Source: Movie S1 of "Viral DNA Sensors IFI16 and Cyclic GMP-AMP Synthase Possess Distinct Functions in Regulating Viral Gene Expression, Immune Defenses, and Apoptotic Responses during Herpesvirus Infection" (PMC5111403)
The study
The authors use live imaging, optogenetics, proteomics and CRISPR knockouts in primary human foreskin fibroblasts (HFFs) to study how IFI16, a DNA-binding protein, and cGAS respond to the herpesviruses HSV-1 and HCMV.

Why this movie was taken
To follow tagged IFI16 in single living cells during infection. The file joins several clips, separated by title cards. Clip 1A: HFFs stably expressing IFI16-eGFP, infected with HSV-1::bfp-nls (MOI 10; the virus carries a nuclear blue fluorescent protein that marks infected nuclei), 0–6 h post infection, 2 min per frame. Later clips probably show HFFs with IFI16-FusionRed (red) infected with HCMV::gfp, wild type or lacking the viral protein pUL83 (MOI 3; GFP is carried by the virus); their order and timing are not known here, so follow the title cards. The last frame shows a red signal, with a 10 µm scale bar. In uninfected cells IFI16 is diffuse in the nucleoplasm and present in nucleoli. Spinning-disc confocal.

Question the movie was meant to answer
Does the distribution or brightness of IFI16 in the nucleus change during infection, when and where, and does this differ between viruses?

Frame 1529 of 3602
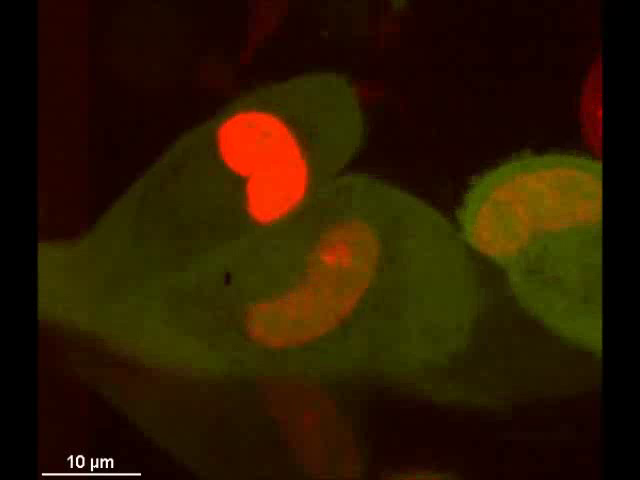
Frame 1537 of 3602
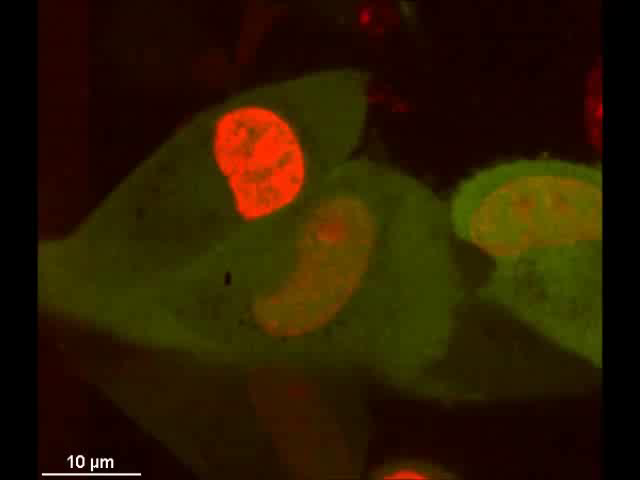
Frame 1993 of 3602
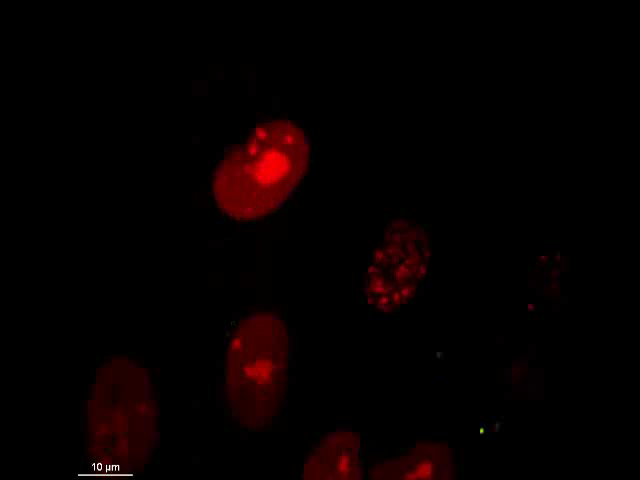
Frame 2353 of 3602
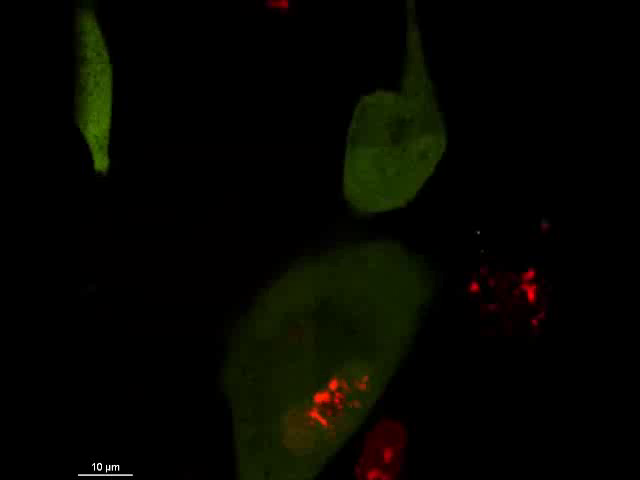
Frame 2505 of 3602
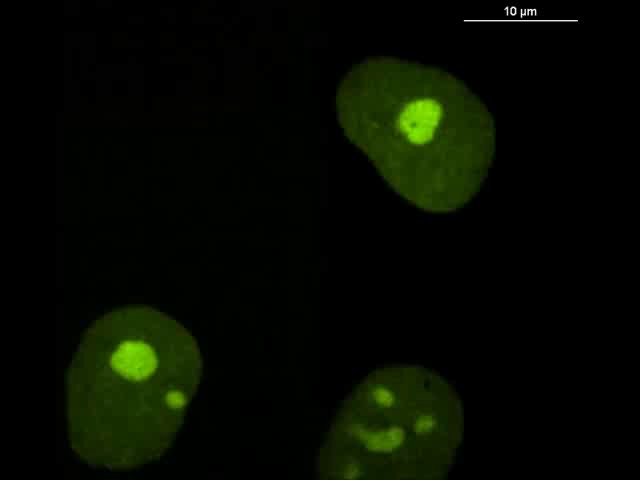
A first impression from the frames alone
A nucleolus appears to break up and feed growing IFI16 assemblies. Seen: at 1993 small foci lie beside one compact nucleolus. At 2058 the foci are larger, packed around the nucleolus, and the nucleolar mass has tails reaching toward them. By 2161 no single nucleolus can be recognised and large clumps fill the area. Notes found total signal nearly level at the start of this change. Inference: nucleolar IFI16 may be released, or nucleolar material may physically enter the assemblies. The nucleolus may therefore be a store of sensor, or nucleolar stress may accompany sensing.

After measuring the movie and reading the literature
The sensor leaves the nucleolus; the nucleolus stays
In two of two measured cells infected with a cytomegalovirus lacking pUL83, the DNA sensor IFI16 drained from the nucleolus as IFI16 clumps grew, and in the one cell where it could be checked a nucleolus-sized, GFP-poor area stayed in place for hours, so the nucleolus itself probably did not break up.

Untested first: no nucleolar marker or photoconversion exists here, so the fate of nucleolar IFI16 cannot be proved. A fixed order of depletion, which I first favoured, failed its test in a second nucleus.

IFI16 normally sits in the nucleoplasm and, more densely, in nucleoli. The first reader saw one nucleolus in a dUL83-HCMV cell lose its outline as neighbouring clumps grew, and asked whether it breaks up and feeds them.

The red-channel change is real in that nucleus: compact until about frame 2080, grainy from about 2087, no longer distinct by about 2164. It is the cell printed as Fig. 1D. The 'tails' look like foci resting against the nucleolus.

Where does clump IFI16 come from? In nucleus 1, foci gain 77k between 8.0 and 8.9 h with no measurable nucleolar loss (111k to 117k, partly clipped) while the nucleoplasm falls 92 to 79; the nucleolus drops later, 110k to 76k, as foci go from 121k to 179k. In nucleus 2 the order is reversed: the nucleolar level falls 224 to 161 while the nucleoplasm rises 39 to 46 and foci gain only 15k; foci grow afterwards. So nucleolar loss accompanies clump growth in 2 of 2 nuclei, and the second fits release from a store, although a focus shift may add to its later rise.

Does the nucleolus break up? Virus-encoded GFP is low in nucleoli; in the wild-type clip its holes match IFI16-positive nucleoli. In nucleus 1 one hole persists to frame 2346, 80% of it inside the old nucleolar mask, and the paper's 13.1 h GFP panel shows it. Against a simple reading, it covers only 61% of that mask and is shifted about 8 px, and granules remain on it; remodelling is not excluded. This is 1 of 1 testable cells. Nucleus 2 loses nucleolar IFI16 with foci mostly at the rim, away from the nucleolus, leaving a dim disc.

Elsewhere: the mock nucleolus is steady; the WT HCMV cell keeps its nucleoli to at least frame 1471, faint by 1534. HSV-1 cells in S2 and S3 lose nucleolar signal with the whole nucleus, so they are not repeats.

Exchange is the simplest mechanism (inferred). PMC10359621 already reports second-scale turnover of nucleolar IFI16, departure from the nucleolus, a likely contribution to puncta and an anticorrelation in HSV-1; the source paper reports nucleolar elimination in HSV-1. The store idea is therefore known, break-up is unlikely, stress is untested. What remains is a late HCMV-mutant instance in two nuclei.

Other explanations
1. The nucleolus fragments and its material enters the assemblies: about 8%. For: grainy red texture, bodies touching it, hole smaller than the old nucleolus and shifted. Against: one persistent GFP-poor body (1 of 1); nucleus 2 loses nucleolar IFI16 without adjacent clumps (1 of 1).
2. Nucleolar stress or remodelling without fragmentation, possibly together with exchange: about 20%. For: hole 668 against 880 px. Against: different channels and thresholds; no nucleolar marker.
3. Focus change, bleaching or clipping as main cause: about 7%. For: block-like dimming at 1975 and 2010-2024; total jumps in nucleus 2 around 2136-2143 (287k to 342k), so part of its nucleoplasm rise may be focus. Against: decline and new texture last hours while foci brighten; mock steady.
4. The hole is a viral replication compartment: about 7%. Against: position over the old nucleolus; WT holes match nucleoli.
5. Degradation rather than movement: minor in the dUL83 nuclei (total -11% in nucleus 1 from 7.5 to 11.6 h; total rises in nucleus 2), dominant in the HSV-1 cells.

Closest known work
Nearest: PMC10359621 (opened by passages), IFI16-eGFP fibroblasts. It states that IFI16 leaves the nucleolus and forms foci in HSV-1 and HCMV infection, that nucleolar IFI16 recovers within seconds after bleaching, that the nucleolar pool 'likely contributes' to peripheral puncta, and that nucleolar and peripheral intensities anticorrelate in HSV-1 infection. Same: the nucleolus as a store. Left as new: only the later (8-13 h) drainage in dUL83 HCMV and the GFP-proxy evidence that the nucleolus stays.
PMC5111403 (source, opened): nucleolar elimination in HSV-1; the same cell in Fig. 1D.
PMC6650555 (opened by passages): pyrin mutants that cannot oligomerize keep nucleolar enrichment.
PMC4223080, PMC3266931 (searched for 'nucleol'): nothing relevant.
PMC9412354 (listing only): KSHV reactivation destroys nucleolar architecture; a different virus.

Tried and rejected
Nucleoplasm-first order as a rule: withdrawn, 1 of 2 nuclei contradicts it. S2C and S3A as repeats: withdrawn, loss there is near-proportional to total loss. S2B (d109) measurement: tracker lost the cell in half the frames and may mix nuclei, so unused; Fig. 2B by eye keeps the nucleolus. Tails as budding: separate foci in contact. Fragmentation: made unlikely by the GFP hole, with WT nucleoli as positive control. A third dUL83 nucleus becomes speckled at 1835-1849, but its bright bodies could not be identified as nucleoli; not counted. WT tracking failed after 1338, so later frames were judged by eye. Main-nucleus values after about 2227 unused, cytoplasm included. In S2C and S3A the 'foci' measure includes other nucleoli and was not used.

